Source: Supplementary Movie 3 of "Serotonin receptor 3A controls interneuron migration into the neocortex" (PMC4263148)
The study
The authors use mouse embryonic brain slices, cultures, grafts and knockout mice to test whether 5-HT3AR, an ion-channel receptor for serotonin, plays a part in the migration of cortical interneurons that come from the caudal ganglionic eminence (CGE).

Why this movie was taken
It follows the growth cone (G.C., at the tip of the leading process) of one CGE-derived interneuron (cIN) in the cortical plate of an Htr3a-GFP slice, cut at E14.5 and cultured 3 days. GFP, shown in white, fills the cell; the green arrowhead points to the growth cone. Confocal stacks (10 µm thick) were taken every 2 min. The standard session was 14 min baseline, 14 min of the 5-HT3AR agonist mCPBG (100 µM; red arrows mark exposure), then two 14 min washes. A clock is printed. Scale bar 5 µm. The final image is a drawing of the path travelled and example growth cone outlines: baseline white, agonist red, wash 1 green, wash 2 cyan.

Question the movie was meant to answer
Do the size and progression of the growth cone change during or after agonist exposure, and if so, how and when?

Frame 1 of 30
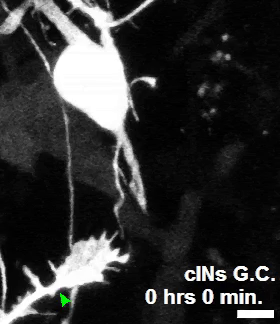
A migrating cortical interneuron steers with the growth cone at the tip of its leading process. In growth cones generally, actin polymerises at the front to push out filopodia and lamellipodia, microtubules from the shaft support the base, and adhesion to neighbouring cells turns that protrusion into advance; the nucleus and soma follow in separate jumps. This CGE-derived cell expresses the Htr3a-GFP reporter, which marks Htr3a promoter activity and fills the cytoplasm but does not show where the receptor protein sits. The 5-HT3A receptor is a serotonin-gated cation channel, so mCPBG should depolarise the cell and probably raise calcium, directly or through voltage-gated channels, a signal that can remodel actin. The experiment asks whether that changes growth cone size or advance, and whether any change washes out.

At time zero, before agonist, the growth cone is broad and apparently motile: the shaft widens into a flattened palm roughly 10 µm long, fringed at its front with short finger-like protrusions, while a few side spikes project from the shaft behind. The large soma nearby appears to belong to another GFP-positive cell, and thin neurites cross the growth cone's surroundings, possible contacts or substrates. One frame cannot show speed or direction; the baseline must establish both.

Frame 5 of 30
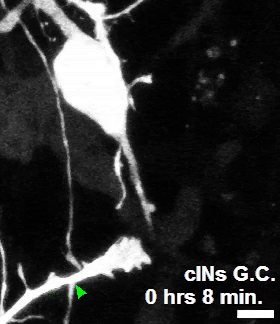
Before any agonist, the growth cone is already advancing in steps: it pauses, rebuilds itself, then pushes forward. For the first 4 min its front hardly moves while the rear of the palm narrows; most front fingers give way to a rounder, smoother edge by 4 min. The tip then gains about 2 µm by 6 min and slightly less than 1 µm more by 8 min. The neck has moved forward further than the tip, so the palm is now smaller, behind a longer, slender shaft. This fits the known growth cone cycle of protrusion, engorgement and consolidation, in which microtubules probably fill the base while its lamella withdraws.

The thin neurite now kinks where the palm used to lie, perhaps dragged by adhesion or simply uncovered. The neighbouring cell retracts one thin process and extends another, so motility is general here. Shrinkage alone during mCPBG would therefore not show a drug effect; sustained loss of size and advance would be stronger evidence.

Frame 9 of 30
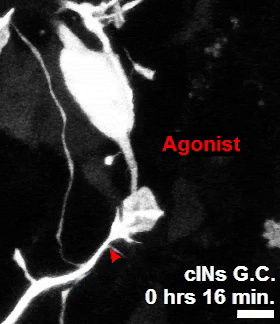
The growth cone turns by splitting and then choosing a branch. At 10 min it is still a single palm; by 12 min it has divided into a broad-tipped arm aimed at the neighbouring cell's process and a slender arm continuing forward. By 14 min the first arm has thickened and sent filopodia to that process, apparently touching it, while the other has shortened. The shaft then bends along the new heading. Contact adhesion probably stabilised one arm, with microtubules filling it, though overlap in the stack could mimic touch.

At 16 min, the first frame with mCPBG, the tip has spread into a wide, thin lamella, roughly 5–6 µm across, further along that course. Early calcium-driven actin assembly could do this, but the cone was as broad at time zero and was already rebuilding, so the agonist cannot be credited yet. The soma and neurites also shift slightly, so part of the displacement may be slice movement at the solution change. No arrest is visible so far.

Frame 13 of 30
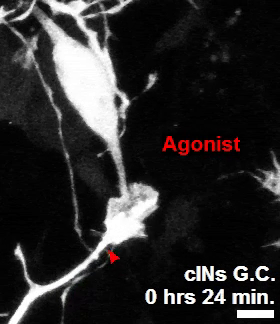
During the first 8 min with mCPBG, the growth cone nearly stops advancing yet stays large and active. Its front edge gains well under 1 µm, compared with roughly 3 µm in the first 8 min of baseline. The palm thickens, shown by GFP-rich cytoplasm filling its centre by 20 min. That cytoplasm shifts into one lobe at 22 min, and by 24 min a thin lamella spreads again ahead of a dense base, giving a cone about 9 µm long. Actin is probably still assembling and ruffling at the edge while cytoplasm, perhaps with microtubules and organelles, enters the base.

Receptor-driven calcium entry could uncouple protrusion from traction, but the cone also sits against the neighbour's process, where contact alone could hold it. Baseline included a 4 min pause too, so this longer stall is only suggestive. The neighbouring soma tapers and its fine processes keep remodelling, so the agonist has not frozen motility generally. No sustained shrinkage or retraction is visible yet.

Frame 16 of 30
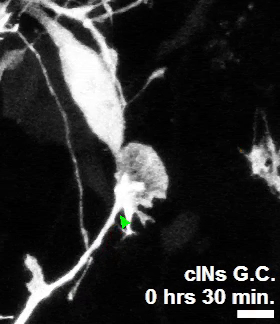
The growth cone breaks out of its stall while mCPBG is still present, climbing the neighbour's process and spreading into a larger fan. Its tip gains about 3 µm by 26 min, 1.5–2 µm by 28 min and under 1 µm by 30 min, the first wash frame. Nearby structures shift by less than 1 µm, mostly across this path, so drift explains little. The spread area rises from about 45 to 54 µm² by 28 min and 66 µm² at 30 min, now above the 44–47 µm² of the first baseline images, so enlargement is under way before the wash could have acted. Actin assembly is probably driving the thin lamella while adhesion to the process supplies traction. The GFP-dense base and shaft follow, leaving trailing fingers that look like retraction fibres. The cone now reaches the neighbour's soma, and that process is either covered or retracted.

The earlier stall therefore looks like a pause, not lasting arrest. The burst is no faster than the turn at 10–16 min of baseline, when the front covered a similar distance in 6 min, so speed alone does not show promoted advance. The growth in area is the more unusual change; agonist signalling could drive it, but so could contact with the process. The shaft's side branch also thickens.

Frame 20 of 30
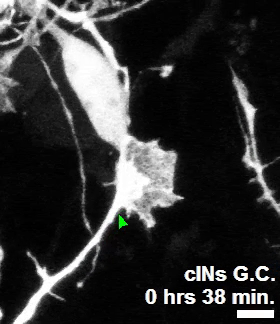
In the first 8 min of wash, the growth cone nearly stops climbing but keeps enlarging, rebuilding its fan in place. Its spread area rises from about 66 to 87 µm², roughly twice its size in the first baseline images. Once the slice's drift of roughly 0.5–1 µm is allowed for, the front gains little relative to the neighbour's soma, so protrusion is going into width rather than travel. The smooth fan splits into two lobes by 32 min, becomes jagged by 34 min, then merges into one broad, angular lamella with a spike by 38 min. Actin is probably still turning over at this edge while GFP-rich cytoplasm, perhaps with microtubules, fills more of the base. The trailing fingers broaden into a lobe by 32 min, so they were not simply retraction fibres.

Agonist removal has not halted the enlargement that began during mCPBG; residual drug, lasting signalling or adhesion to the soma could each explain this. Another GFP-positive process gains roughly 8 µm while resolving its fork into one dominant tip, so the stall is local. The shaft's side branch thins after 34 min.

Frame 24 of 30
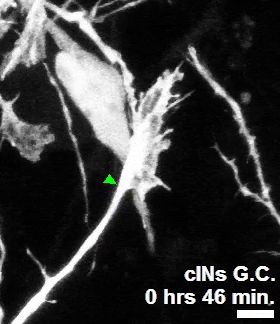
The growth cone breaks out of its hold and makes its longest advance so far, running up the neighbour's soma and then away from its flank into more open tissue. By 40 min the fan splits, and its front lobe gains 3–4 µm along the soma's flank. At 42 min the lamella is stretched out. By 44 min its front has given way to branched fingers that overlap a small bulb-tipped process, while the rear lamella is still broad. By 46 min a GFP-rich arm has filled that route and the rear lobe has shrunk to short spikes. Its withdrawal uncovers a tapered process below the soma, where the neighbour's own process ran before the fan hid it. The front has gained about 10 µm in 8 min, against roughly 3 µm early in baseline. Probably filopodial contact chose the path, then microtubules and cytoplasm followed.

The cone is now longer but narrower. Its area peaks near 90 µm² at 44 min and falls to about 73 µm² at 46 min, so the surge begins at full size and redistributes it. It spans late wash 1 and early wash 2, so it could be a delayed agonist effect. However, a nearby process also gains about 6 µm and another growth cone expands, so contact guidance or a slice-wide change remains possible.

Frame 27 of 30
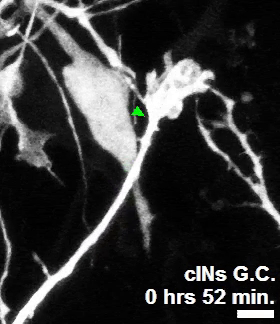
The growth cone now consolidates its surge: it pulls in its rear, concentrates cytoplasm at the front, and turns toward another GFP-positive process. At 48 min the rear spreads as a thin lamella with spikes, but by 50 min this has collapsed to one thin filament, probably by actomyosin contraction and loss of adhesion. By 52 min the neck has moved forward roughly 9 µm, while the front has gained only about 3–4 µm, mostly sideways. The cone shortens from about 18 to 10 µm and its area falls from roughly 80 µm² at 48 min to 50 µm², becoming compact, GFP-dense and round-lobed; the darker patches may be vesicles or gaps between folds.

A front spike meets or overlaps the other process's tip by 48 min; that process then kinks and thins at the contact, while a neighbouring branch grows toward the cone. Contact may steer the turn. The shrinkage follows washout, but baseline consolidation looked similar.

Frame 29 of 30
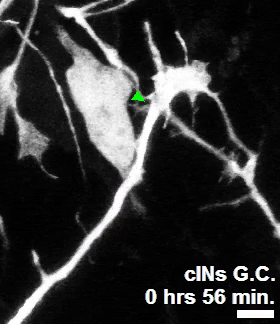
The growth cone stops advancing and tests its surroundings while apparently staying attached to its neighbour. By 54 min its compact front opens into a thin, ragged lamella reaching about 3 µm further, and the neck follows by roughly 2 µm. By 56 min that lamella has withdrawn into a dense palm. Actin assembly probably drove the extension and actomyosin contraction the withdrawal. Two long fingers now project forward. One lengthens from a short spike, so it looks like an exploring filopodium; the other may be a remnant left by the lamella.

These fingers point away from the neighbouring process, so the turn described earlier is not a commitment. That process's second branch now reaches the cone's base, and its fork shifts about 2–2.5 µm closer as the branches straighten, suggesting adhesion under tension. A focus shift may contribute, since the nearby soma's processes also fade. Late in wash 2, the cone remains motile but with little net advance, so contact could hold it without any agonist effect.

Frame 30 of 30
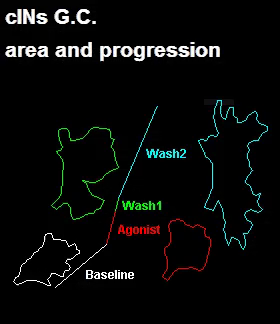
The summary shows a growth cone whose travel slows with mCPBG while its outline does not shrink, followed by larger outlines and a long final run. The outlines fit the movie frames at the same scale, so the net path is about 9 µm in baseline, 5 µm with mCPBG, under 2 µm in wash 1 and 14 µm in wash 2. The outlined areas are about 35, 39, 73 and 100 µm²: barely changed with agonist, doubled in wash 1 and nearly tripled for wash 2.

Each outline is one moment, fitting the cone near 6, 18, 32 and 42 min. The baseline example is therefore taken after the cone had narrowed from about 44–47 µm², and the agonist example comes only 2 min into recorded exposure, before the cone spread to about 54 µm² by 28 min. The wash 2 example matches the stretched cone at 42 min, the last wash 1 image on the 14 min schedule, and includes an area over the neighbour's soma where the cone's edge is hard to separate. The cone had shrunk to roughly 36 µm² by 56 min.

Receptor-driven calcium may have reduced traction while actin kept building the edge, with advance resuming as signalling subsided; this is a guess. Straight segments hide pauses, and the short wash 1 path suggests fan spreading was not counted as advance. One cell, touching neighbours and without a vehicle control, cannot exclude contact or solution-change effects.

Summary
A migrating interneuron steers with its growth cone. Actin probably spreads the edge, adhesion supplies grip, and cytoplasm and microtubules follow into the chosen arm. 5-HT3A receptor activation could alter this through depolarisation and calcium, neither of which is seen here; earlier work places the receptor with F-actin at growth cone tips and shows that it admits calcium (reviewed in PMC3686152).

In baseline (0–14 min), the cone paused, narrowed from about 45 to 30 µm², advanced, then split and kept the arm facing a neighbour's process. With mCPBG (from 16 min), its front stalled for about 8 min while the palm stayed active, then climbed that process and fanned out to about 54 µm² by 28 min. In wash 1 the fan barely advanced but widened to about 87 µm² by 38 min, when the front began a surge of about 10 µm by 46 min, running into wash 2. The rear collapsed by 50–52 min, leaving a compact cone that then probed with little net advance until 56 min, back to about 36 µm².

The summary path starts and turns near the cone's neck, so it probably tracks the base. That explains why wash 1 looks short although the front had already surged.

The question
The movie answers partly. Progression changed: the base path fell from about 9 µm in baseline to 5 µm with agonist and under 2 µm in wash 1, then rose to 14 µm in wash 2 (frame 30). The front, however, burst forward late in agonist (frames 13–16), no faster than late in baseline, and again from 40 min (frames 20–24).

Size did not fall with agonist; it rose. Enlargement began during exposure, mainly after 22 min, and continued through wash 1 to a peak near 90 µm² at 44 min, about twice the largest baseline size, before reversing (frames 9–29). The drawn outlines understate the agonist stage because they show single moments, and the wash 2 outline fits the cone at 42 min.

In the companion movie, an MGE-derived cone given the same agonist stayed within its baseline size range. Its front also moved little during agonist (about 3 µm in 12 min) and jumped late in wash 2, although its drawn path shows no slowing. Enlargement is therefore the better candidate for a CGE-specific response than the timing of advance. In other neurons, calcium transients are most common when growth cones pause (PMC4061854), and Wnt signalling makes axonal cones pause and enlarge together (PMC4529215), so a slow, large cone is a plausible signalling response. One cell of each type, the CGE cone touching neighbours, without vehicle or antagonist, cannot prove it.

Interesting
First, the cone selected the arm facing a GFP-positive neighbour, climbed its process and paused at its soma. Interneurons may guide one another by adhesion. Confidence is moderate, because overlap within the stack could mimic contact, and the enlargement coincided with this contact. Membrane labelling at higher axial resolution, and ablation of the neighbour, would test this.

Second, the shaft's side branch moved only about 2–3 µm, similar to nearby neurites, while the cone travelled far beyond it. The process therefore probably lengthens near its tip rather than sliding forward whole. Confidence is fairly high if it is the same branch throughout. Photobleached marks on labelled microtubules would test this.

Third, other GFP-positive cells also changed late: one process extended and branched toward the cone, and another growth cone spread. This could be a shared delayed response, mutual attraction or normal motility. Confidence is low. Vehicle, antagonist and Htr3a-knockout slices, with calcium imaging and many isolated cones, would separate these.

